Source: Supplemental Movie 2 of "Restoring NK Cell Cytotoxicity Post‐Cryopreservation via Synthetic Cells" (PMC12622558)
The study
The authors culture primary human NK cells alone or together with activated T cells from the same donor, then film them with tumour cells to compare how they behave and kill.

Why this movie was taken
It tests antibody-dependent killing in a 2D well. Target cells are loaded with calcein (green; live cells hold the dye, and cells lose it when their membrane fails). The main text and figure legend say the targets are Raji B-lymphoma cells with the anti-CD20 antibody rituximab; the supplementary legend says K562, so the target line is not fully certain. Effector cells are not dyed and show only in the grey transmitted-light image. Left panel, "NK": NK cells cultured alone. Right panel, "NK+CD4": NK cells co-cultured for 3 days with bead-stimulated CD4+ T cells (NK:T 1:2). Effector-to-target ratio 2.5:1. 20× objective, an image every 10 min for 4 h at 37 °C; no clock is printed. Scale bars 40 µm.

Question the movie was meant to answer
What happens to the green target cells over time in each panel, and do the two panels differ?

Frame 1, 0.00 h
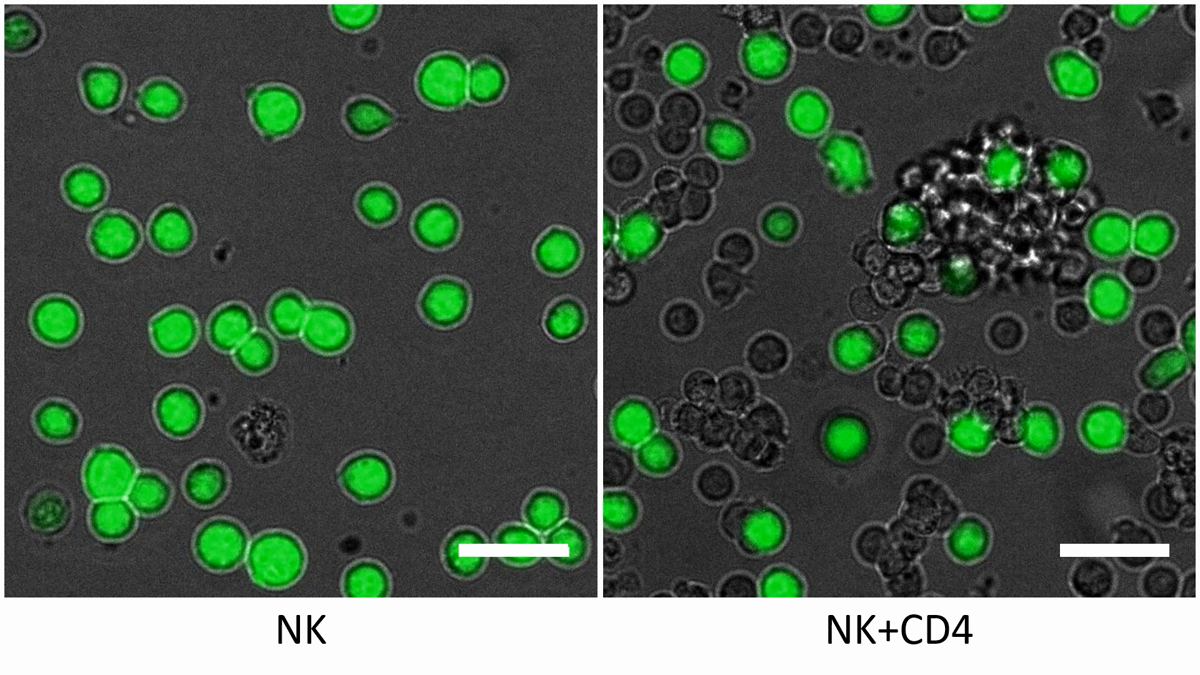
The system is a cell-killing assay in which NK cells meet antibody-coated tumour targets. If these are the Raji cells of the main text, rituximab binds CD20 and its Fc tail engages CD16 on the NK cell. From other work, that contact drives an immune synapse, where perforin and granzymes are released; death-receptor ligands can also kill. Live targets retain calcein, so its loss reports membrane failure rather than the first lethal hit. The experiment asks whether three days with activated CD4+ T cells makes NK cells better at this; in rituximab cultures with Raji cells, T cells supported NK killing through contact and local IL-2 (PMC8783893).

At the start most targets in both panels are intact, round and calcein-filled. A few in the NK panel are already dim, perhaps poorly loaded or unhealthy, so they set a background. Target pairs and triplets there touch each other, which is not attack.

Effectors differ sharply: despite the stated 2.5:1 ratio, the NK field holds one granular, probably dead body and about ten small dark specks that could be debris or small unstimulated cells, against about a hundred undyed bodies in the NK+CD4 field. There they are single and clumped, several touching targets, plus a large refractile aggregate with targets at its edge. NK and T cells cannot be told apart here, and local effector density could itself affect killing.

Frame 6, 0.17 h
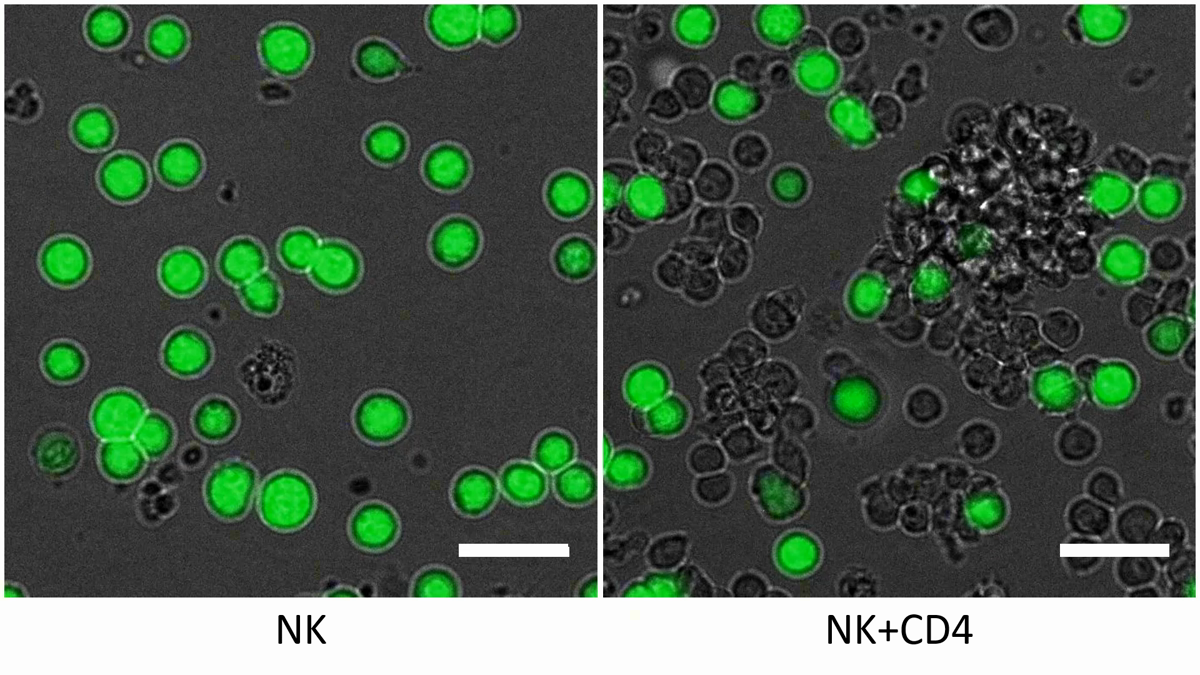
The NK+CD4 effectors are already killing. A target touching effectors in the lower part of the field was bright and is now dim and patchy, so its membrane is probably failing. Two bright targets at the top of the large aggregate, and one beside a smaller clump below it, no longer show calcein. They have probably leaked their dye, although burial or displacement within a three-dimensional clump could also hide them. Most targets with little or no effector contact stay bright, which favours contact-dependent attack over general dye leakage. Loss within ten minutes fits perforin-type lysis better than slower death-receptor signalling, but contacts made before filming could have given a head start. Effectors are also packing more tightly into clumps, some holding targets.

In the NK panel, the same targets keep their calcein, and the dim one is essentially unchanged. Small undyed bodies have appeared near a target trio without visible damage. Both fields have shifted as a whole, so this displacement is not migration.

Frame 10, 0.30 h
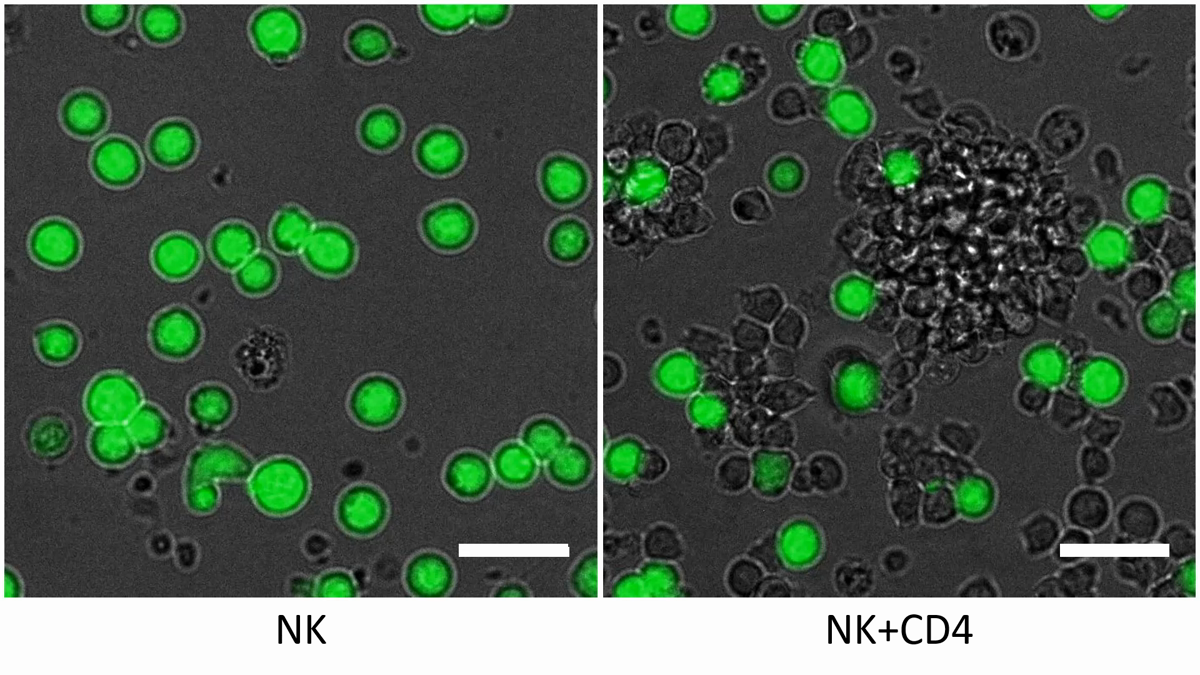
The NK+CD4 effectors keep drawing targets into their clusters and probably keep killing there. Inside the large aggregate, which is now more compact, two weak or patchy targets no longer show calcein. One of the bright targets at its far edge is also missing. Membrane failure is likely, though burial or displacement remains possible. Effectors now crowd around another target at the opposite edge of the field, and it still holds its dye. A calcein sliver in the lower clump could be a target fragment or target material torn off by an effector. The dim target I called failing still holds patchy calcein, so it has not fully lysed.

In the NK panel, one target has bent into a hook with a small bright lobe and dimmed. This suggests cortical injury or blebbing, perhaps with some leakage, but thinning or active shape change could also explain it. Small undyed bodies lay nearby, without a clear effector synapse. Its neighbours remain round and filled.

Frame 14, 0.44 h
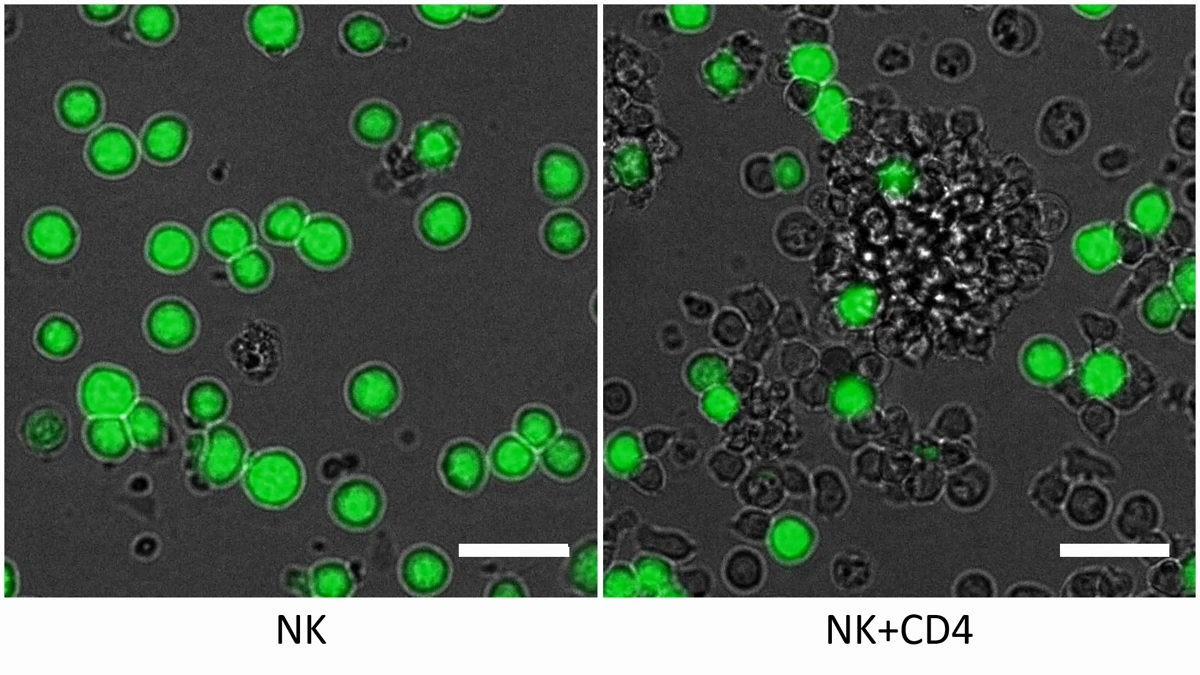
The NK+CD4 effectors are now completing kills. The patchy target I was following in the lower field is reduced to an undyed body with a trace of calcein. A bright target on the small clump nearby has also lost its dye, leaving a pale round cell in about the same place; this favours membrane failure over burial. Two more effector-bound targets, one in the clump at the field's outer edge and one in the lower-left clump, drop to about half their brightness and turn patchy in one imaging step, while the latter's touching neighbour stays full. Partial leakage or effectors lying over them could explain this, so these two are not yet kills, but the change is selective for individual targets. A third, gripped by an effector near the upper edge, has a blebbing rim and is dimming. Effectors are also engaging new victims: one has paired with a previously isolated dim target, and others surround still-bright cells.

In the NK panel, one smooth target has become ragged and dimmer beside new granular undyed bodies, which may be effectors or its own blebs. The hooked target has rounded up and brightened, so its earlier dimming was probably shape change rather than leakage.

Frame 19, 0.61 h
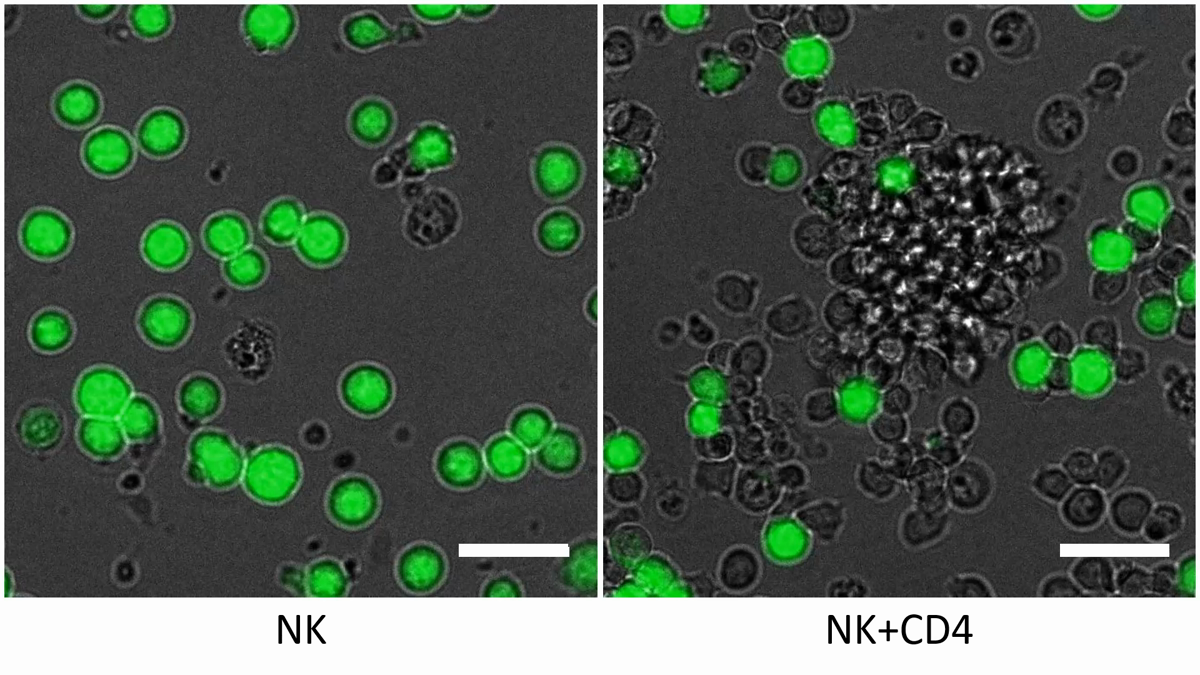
NK cells cultured alone now appear to make their first clear kill. A smooth, calcein-filled target below the ragged one has become an undyed, granular body of similar size in almost the same place within one imaging step, so its membrane has probably failed. It resembles the granular body seen since the start, which may be an earlier dead target. A chain of small undyed bodies, about the size of resting lymphocytes (6–8 µm), now runs from the ragged target to the new ghost and touches both; this favours separate effectors over blebs, although their identity is not marked. The ragged target keeps its calcein. Near the upper edge, a dim target that has tapered toward specks at its tip since the start draws out a longer neck with a faintly dyed end, suggesting slow pulling or membrane shedding rather than a new attack.

The NK+CD4 effectors keep killing. The large aggregate has reorganised and a bright target at its lower edge no longer shows calcein, through lysis or burial; another target embedded in it stays bright. The clump-bound target near the upper edge has dimmed to about half its earlier level and looks blebbed, and a pale cell with residual calcein now lies beside the corner cluster, probably leaking. Effectors also bridge and surround two still-filled targets, so engagement again precedes membrane failure.

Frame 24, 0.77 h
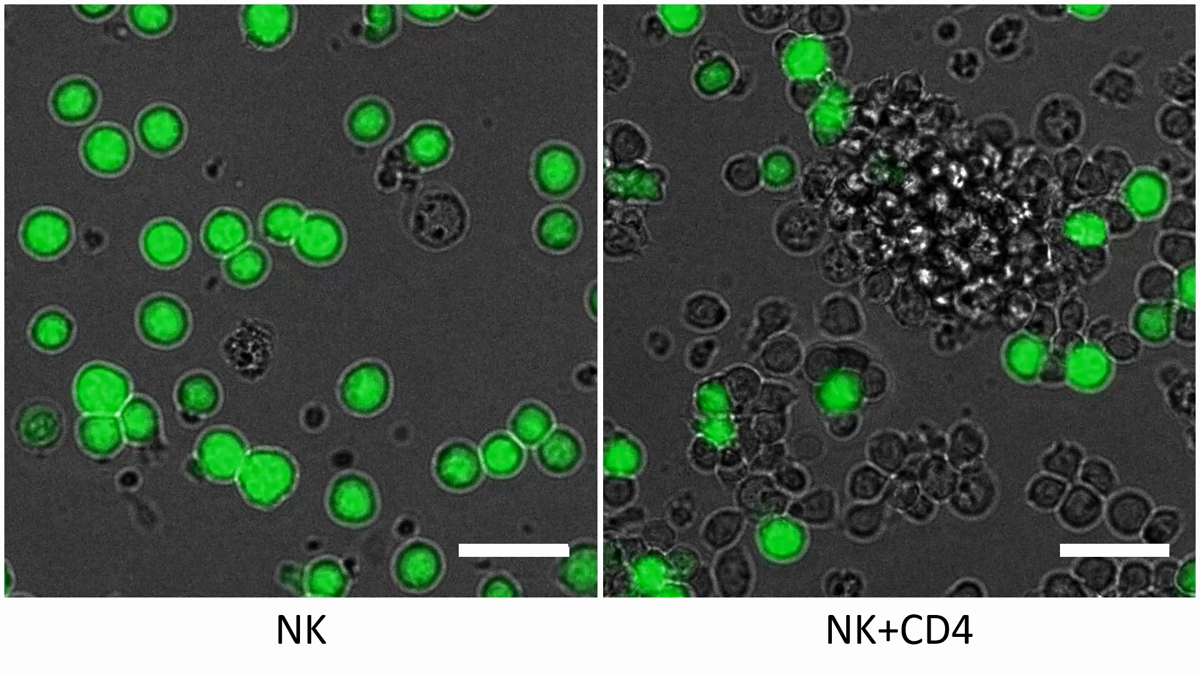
The NK+CD4 effectors have probably killed the target embedded in the large aggregate: its calcein falls by almost nine tenths in one imaging step, leaving only a faint patch near the same place. Membrane failure fits best, although the aggregate has rearranged and could partly cover it. Its neighbour at the upper edge has gone from smooth to lobed and uneven, as have targets in the outer-edge and lower-left clumps, suggesting cortical damage or pulling by attached effectors. The aggregate has spread to meet a target-effector group beside it, while its lower target has separated with effectors still bound. The patchy target near the upper edge has become smaller and smoother but keeps about half its dye, so shrinkage is visible without complete lysis.

In the NK panel, the undyed granular body keeps about the same size but has cleared into a rounder, paler ghost with a few dark inclusions and a thin outer veil, which supports lysis; a small undyed body still touches it. The ragged target beside it has rounded up and retained calcein, so that deformation was at least partly reversible. The stretched upper target has contracted and looks dimmer, while most others remain intact.

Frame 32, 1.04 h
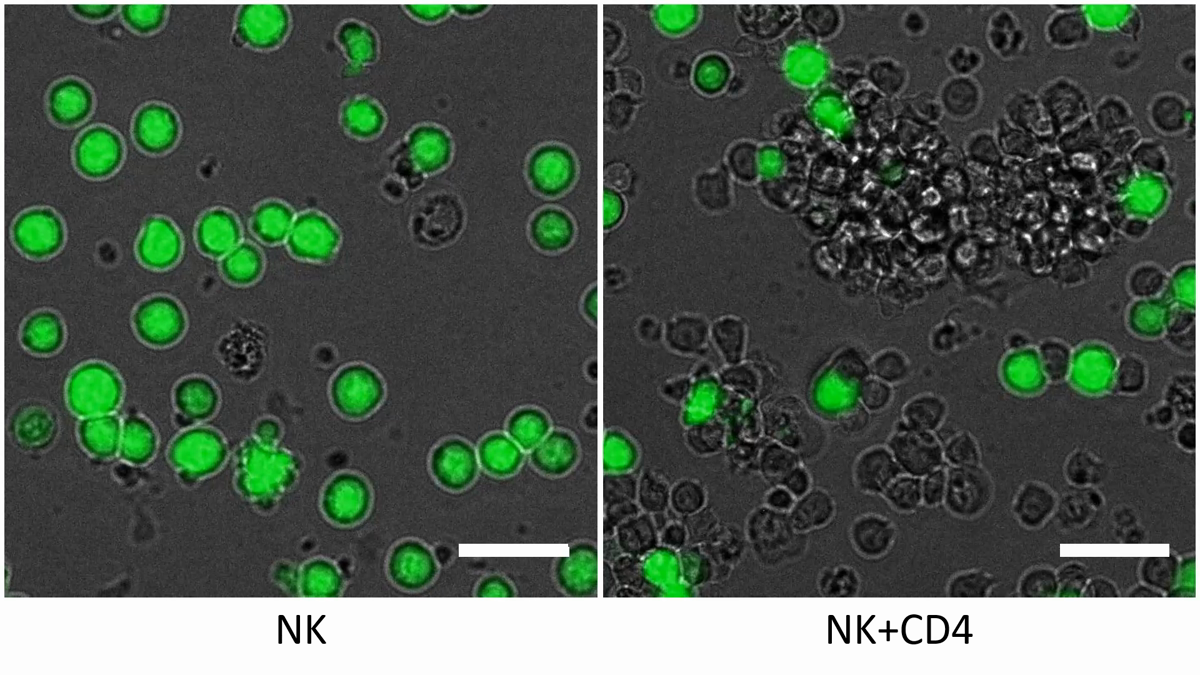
NK cells cultured alone may now be injuring more targets without lysing them. In the lower touching pair, one smooth target erupts into blebs within one imaging step, at about 0.87 h, then carries a small dyed satellite while its body stays full of calcein. This suggests a cortex tearing away from a still-sealed membrane, as in granzyme- or death-receptor-driven apoptosis; sublytic perforin injury or spontaneous death could also explain it, since no clear synapse is visible. In a related assay, apoptotic bodies left by NK attack kept their calcein (PMC4619620), so such a target may already be doomed. The upper stretched target has become smaller and ragged, with a trailing fragment. Most neighbours remain round and dyed, and the earlier ghost is almost unchanged.

The NK+CD4 effectors still kill faster. The lone bright target below the lower-left clump and the lobed one on the large aggregate's outer side both lose calcein in one step, probably by lysis, though the second could be buried as the aggregate spreads into two lobes. Within the lower-left clump, one target breaks into dyed patches while another stays bright. Two targets bridged by an effector still hold their dye, so contact alone does not mean immediate lysis.

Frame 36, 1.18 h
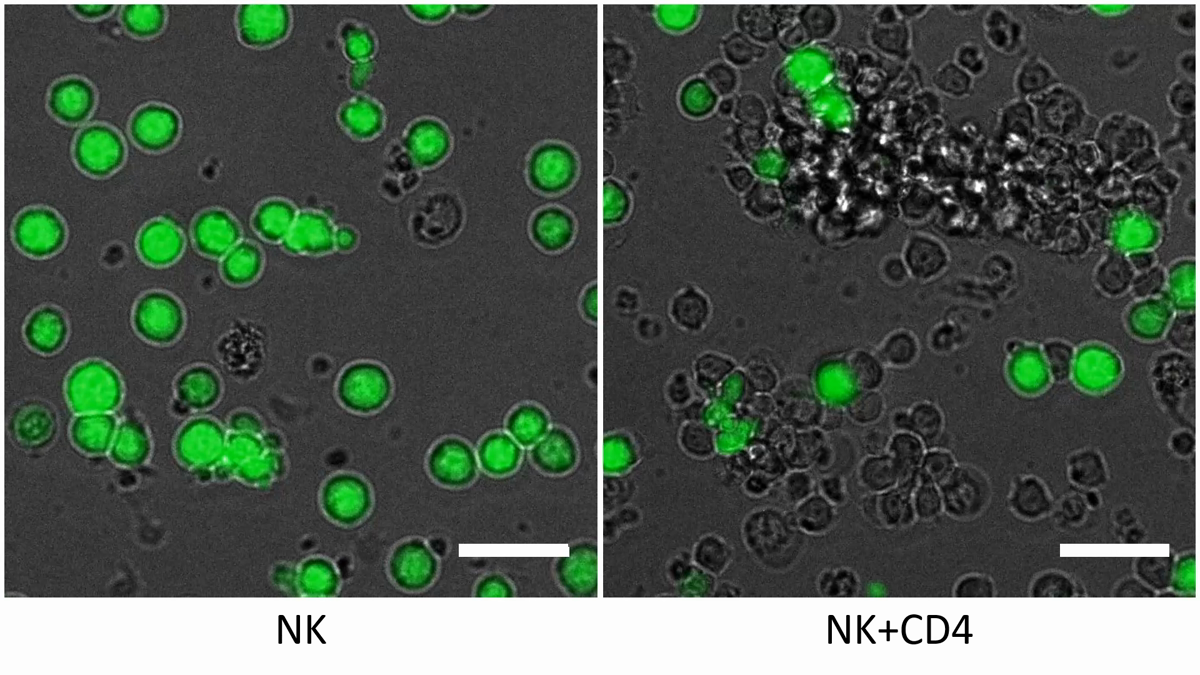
NK cells cultured alone are still injuring targets without opening their membranes. The blebbing target now bulges into several calcein-filled lobes against its neighbour, and a second, previously smooth target in the touching group above has become lobed and pushed out a dyed satellite. Dye kept inside the lobes favours an apoptotic-type contractile cortex over perforin lysis, although separation into fragments is not shown, no effector is clearly bound to either, and spontaneous death remains possible. The upper ragged target has pinched into a round body and a dimmer lobe or fragment; most others are intact.

The NK+CD4 effectors have packed the two-lobed aggregate into one dense band, and the faint calcein patch inside it is nearly gone, through final leakage or burial. The formerly isolated dim target, effector attached, is now held at the band's edge. In the lower-left clump the dyed material is a string of lobes, either targets squeezed between effectors or a fragmenting one. One effector has left the bridged pair, yet both targets stay full, so contact can end without visible lysis. The corner cluster has largely left the view; its bright target is no longer seen and cannot be counted as a kill.

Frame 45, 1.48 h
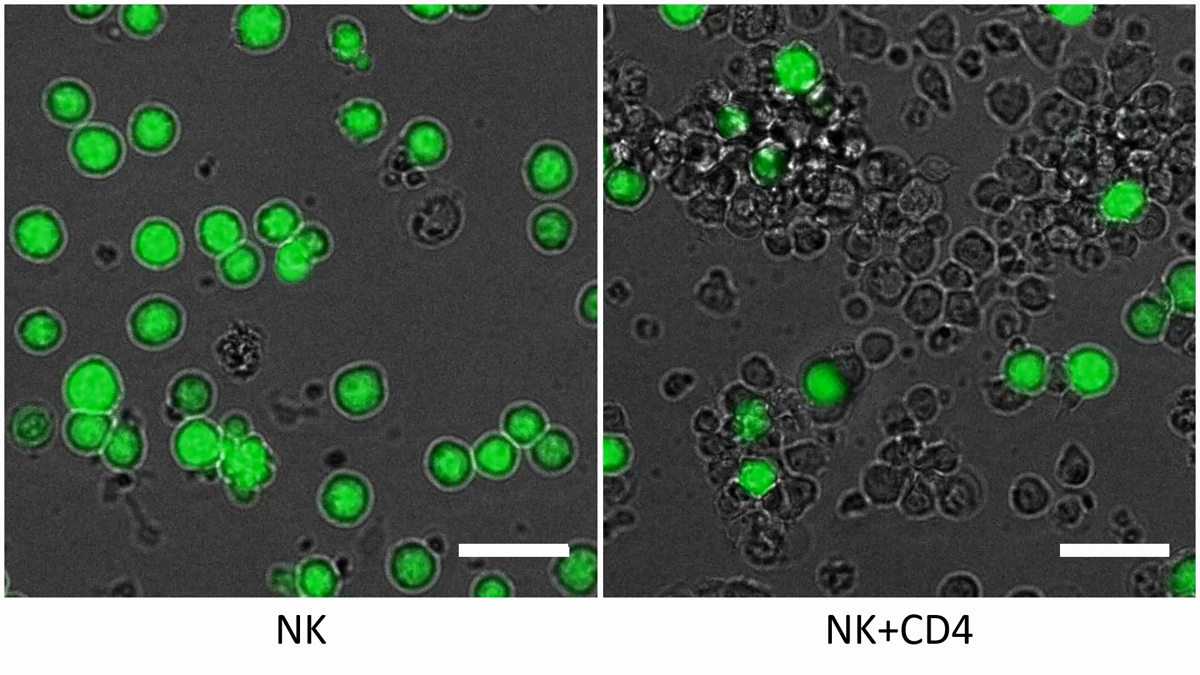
The NK+CD4 effectors continue to kill while their large aggregate opens up. The dense band has split into two clusters joined by a loose sheet of single effectors, probably as adhesions turn over and motile cells crawl out. Of the two targets touching at its upper edge, the inner one shrinks to a dim streak and then a trace, so it has probably leaked, while its neighbour stays bright. With the effectors now more spread out, no bright hidden targets emerge between the clusters, which favours lysis over burial for some earlier losses. The shrunken, clump-bound target from near the upper edge has also joined the cluster, still dyed. The lower-left string has resolved into two compact bodies, one patchy and one bright, so effectors had probably squeezed these targets out of shape. The bridged pair remains full.

In the NK panel, no further target clearly loses calcein. The lobed target in the central group has reorganised into a smooth bright lobe and a dimmer ragged one, and the lower blebbing target also keeps its dye: visible injury, but still no clear membrane rupture.

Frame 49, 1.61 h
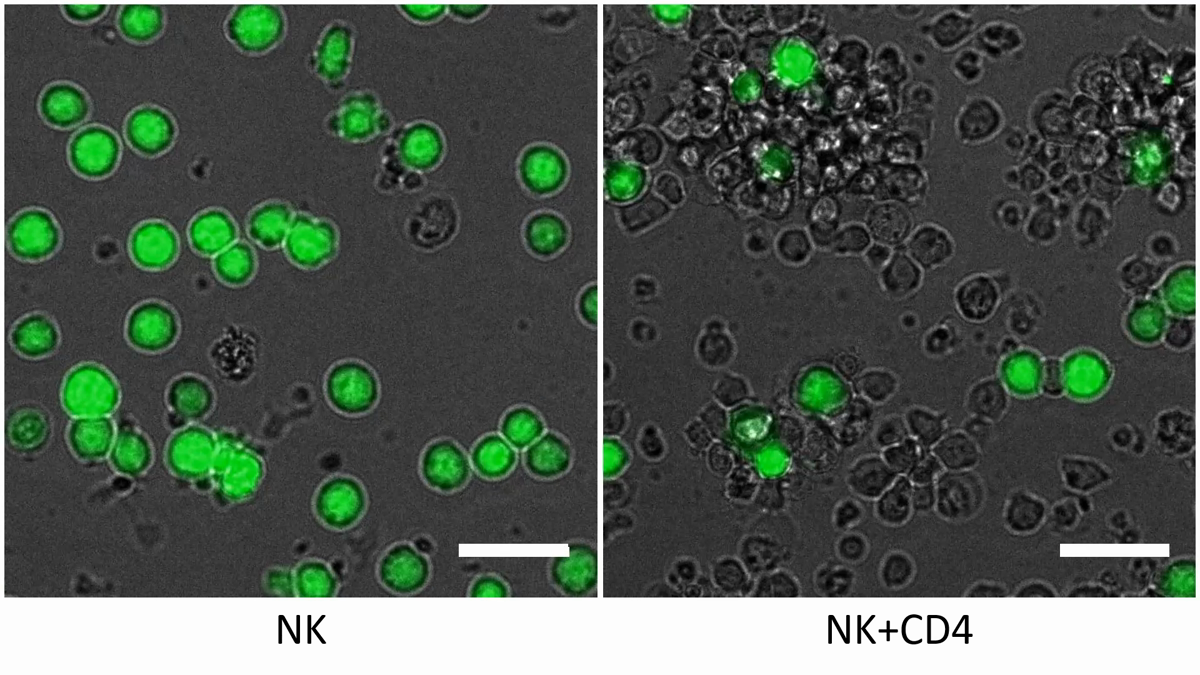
The NK+CD4 effectors have pulled back into separate clusters: much of the loose sheet between them has thinned, and both sides have packed tighter, probably through crawling and renewed adhesion. The target in the outer cluster falls to about half its brightness and looks patchy in one step; effectors climbing over it could mask its dye as well as membrane leakage could dim it, so it is not a kill. In the large aggregate, two targets dim further while the uppermost stays bright. A target at the top edge no longer appears, but it may have left the view. The bridged pair, still with an undyed cell wedged between, holds its calcein.

In the NK panel, the central lobed target rounds into one filled body, then turns knobbly again, so its lobes were connected. The lower blebbing target likewise reshapes without losing its dye. A third target, in the upper group below the ragged one, roughens and then erupts into blebs all round while its centre stays dyed. These changes suggest contractile, unstable cortices inside sealed membranes; injury is spreading but no new lysis is clear.

